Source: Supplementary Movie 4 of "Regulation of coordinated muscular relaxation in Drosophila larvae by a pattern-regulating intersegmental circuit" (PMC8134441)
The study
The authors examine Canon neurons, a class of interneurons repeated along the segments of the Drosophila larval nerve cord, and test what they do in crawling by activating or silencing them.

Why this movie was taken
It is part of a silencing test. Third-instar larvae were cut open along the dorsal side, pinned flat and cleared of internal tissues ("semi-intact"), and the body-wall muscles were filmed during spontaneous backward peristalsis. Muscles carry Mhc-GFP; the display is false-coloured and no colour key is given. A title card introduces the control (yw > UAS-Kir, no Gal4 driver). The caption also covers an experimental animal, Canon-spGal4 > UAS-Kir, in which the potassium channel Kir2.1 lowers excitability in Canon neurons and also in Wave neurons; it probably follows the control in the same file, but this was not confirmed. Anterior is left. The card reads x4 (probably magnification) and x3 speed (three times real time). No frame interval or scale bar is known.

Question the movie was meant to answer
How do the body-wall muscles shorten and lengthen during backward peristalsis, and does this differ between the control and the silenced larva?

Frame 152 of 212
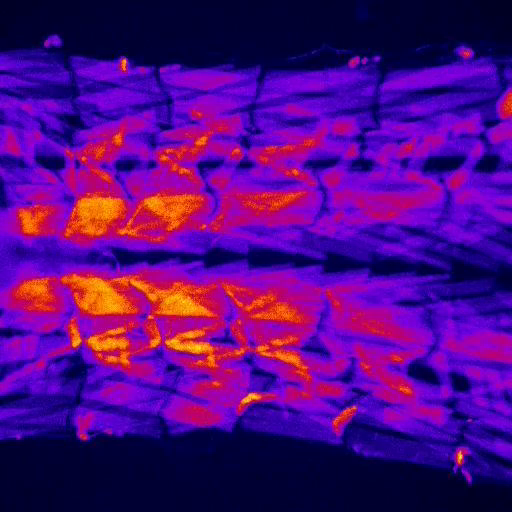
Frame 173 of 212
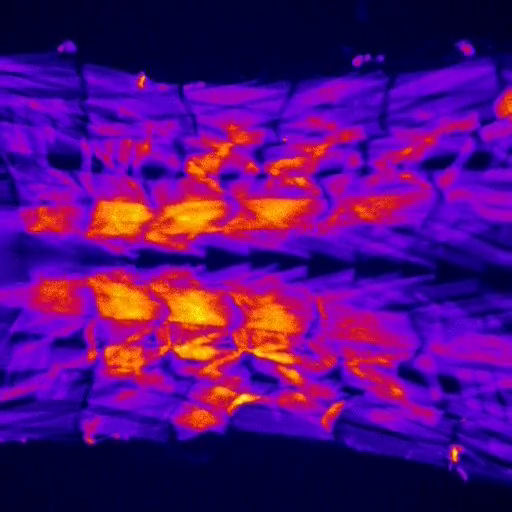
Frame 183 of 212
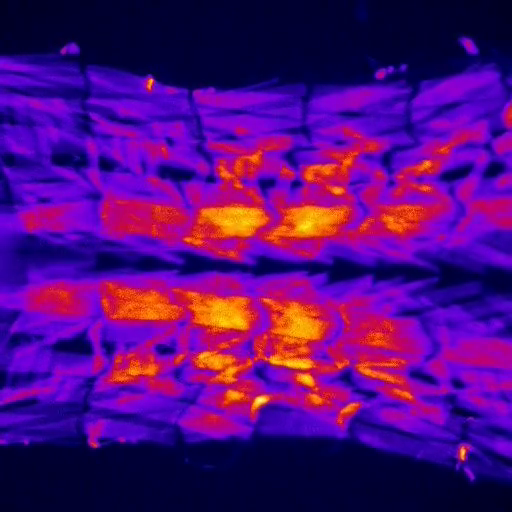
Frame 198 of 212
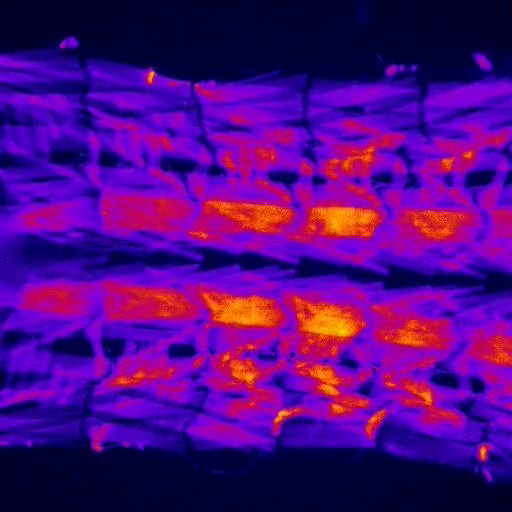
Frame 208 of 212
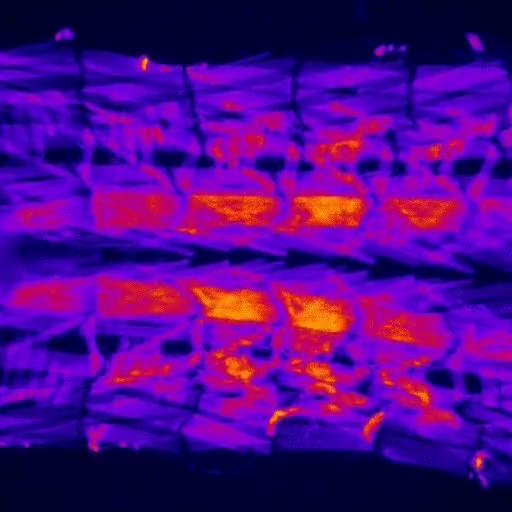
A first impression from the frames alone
A dorsal fibre group shortens and releases while ventral fibres on the same side stay short. Seen: the dorsal patch near the cut edge becomes compact and dense in Mhc-GFP by about 163-169. It then thins and spreads steadily through 183-198 until it is long and dim. The ventral blocks nearby stay dense and gain little length to the end. The notes treated release as one event per segment, but here the dorsal and ventral fields part company. Established: dorsal and ventral body-wall muscles are served by different motor neurons, so their drive could end separately. Inference: the slow release may concern mainly the ventral motor pool, or the dorsal fibre may simply be pulled open as the body wall slides outward. The segment identity of the patch relative to each ventral block is uncertain.

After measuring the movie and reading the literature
One dorsal patch releases with its ventral partner
In one silenced larva, a dorsal muscle patch near the cut edge bunches up and then lengthens more than the ventral muscle of the same segment, but both begin to lengthen at nearly the same moment and on nearly the same time course, so this patch does not show dorsal muscle letting go first.

What could not be tested comes first. There is one wave in one larva of each genotype, no calcium record, and no usable dorsal measurement on the control's lower side. Cause is therefore untested throughout.

The first reader saw a dorsal patch in the Canon-silenced larva shorten and let go while ventral muscle on the same side stayed short. The patch is real: it sits at the lower cut edge and is densest near frame 169. Tracing borders puts it in the same hemisegment as the second tracked ventral block.

Measured there, the contrast is one of size, not timing. The dorsal field goes from 74 pixels to 61 and back to 84; the ventral from 77 to 67 and back to 80. Minima fall within a frame of each other, and half-release differs by 2.6 ± 1.5 frames in about 15. Scaled curves nearly overlie. The reader was right that the ventral block gains little: 20% border to border, under 10% inside the block, against 38% for the dorsal field. The best reading, for this one hemisegment, is a shared slow release that is larger dorsally. Pulling probably adds to it, since patch length follows its outward shift during release (r = 0.90) and its posterior border moves back as the next segment shortens. Edge shift does not explain the earlier shortening, but that does not prove active contraction.

Synchrony is not the rule in this animal. Dorsal and ventral half-release agree within 3 frames in 2 of 6 silenced hemisegments; dorsal leads by 6 to 11 frames in 3 of 6, all on the upper side, and lags by 4 in 1. In the control, 3 of 3 upper hemisegments agree within half a frame. Relative to release time the upper lead is about 40-65%, so the control's speed does not explain its synchrony. This goes against a simple shared release for the whole larva. It is weak evidence for a neural split, because the upper dorsal fields change by only 12-23%, two of three barely shortened beforehand, and the lower side disagrees.

The paper plots only ventral muscle 6 for this experiment. Its wiring diagram puts much Canon-driven inhibition on dorsal motor neurons, which makes early dorsal release an unlikely result of silencing. Earlier calcium imaging groups dorsal longitudinals 1, 3, 4, 9 with ventral 6, 12, 13 at backward onset and reports less coherent offsets. I did not view the images of Supplementary Figs 2 and 7. The other movies opened cannot test the point. The fair test is many waves in several larvae, both fields, both sides.

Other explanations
1. Passive pulling by the moving edge and by the next segment's contraction (about 50% that it contributes; not exclusive with the best explanation). For: length tracks outward shift during release (r 0.90, frames 165-205) and border B3 is carried back 20.5 px in frames 173-183 while D3 shortens (98 px at 169, 85 at 188). Against: shortening and brightening at 157-169 came with almost no outward shift (y 416-418). That excludes edge shift for the contraction phase but does not prove active contraction.
2. Dorsal motor drive ends first when Canon is silenced (about 10%). For: dorsal lead in 3 of 3 upper hemisegments, about 40-65% of the 10-90% release time, against 0-6% in 3 of 3 control upper ones, so the control's faster wave (release 4-7 frames against 11-22) does not by itself explain its synchrony. Against: 0 of 3 lower hemisegments lead by more than 3 frames and 1 of 3 lags by 4.3; upper dorsal fields change only 12-23% and 2 of 3 barely shortened beforehand (start/min 1.02), so border tilt or attachment may set their timing; one wave, one larva; Fig. 5e puts much Canon-driven inhibition on dorsal motor neurons.
3. Measurement or display artefact (about 10%). Approximate colour table (mean distance 7), hand-placed anchors. Against: two trackers agree on direction and on timing of the minimum for D2/V2.

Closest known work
Nearest: PMC8134441 (source, opened) - same movie, delayed relaxation of ventral muscle 6. What it leaves open is whether dorsal fields keep step; one wave here gives a mixed answer. PMC6994239 (opened in passages) - muscle calcium imaging; backward group B2 is muscles 1,3,4,6,9,12,13,28, so dorsal and ventral longitudinals start together, while inactivation times are less coherent than activation; no Canon silencing. Scatter in offset between muscles is therefore already known. PMC6572865 (opened in passages) - Ifb silenced with Kir in Mhc-GFP fillets, transverse contraction reduced; a longitudinal/transverse difference. PMC4559423 (opened in passages) - GVLIs; cites earlier work that ventral/dorsal muscles differ in timing from lateral ones. PMC10409504 (abstract only) - lateral transverse muscles.

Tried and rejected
Patch in a different segment from V2: rejected by border tracing. Splice or repeated frames in 163-198: none by frame differences. Edge shift as cause of the brightening at 157-169: rejected. Dorsal lead as a general rule of the silenced larva: 3 of 6 only. Synchrony as a general rule of the silenced larva: 2 of 6 only. Threshold-based cut-edge position discarded because a translucent bulge contaminated it. Control template tracking of V3 unstable after frame 81, so flow was used. Control lower dorsal borders were not tracked; that side is folded. Movies 2 and 5 are nerve-cord calcium and 3 is a whole larva at low resolution.

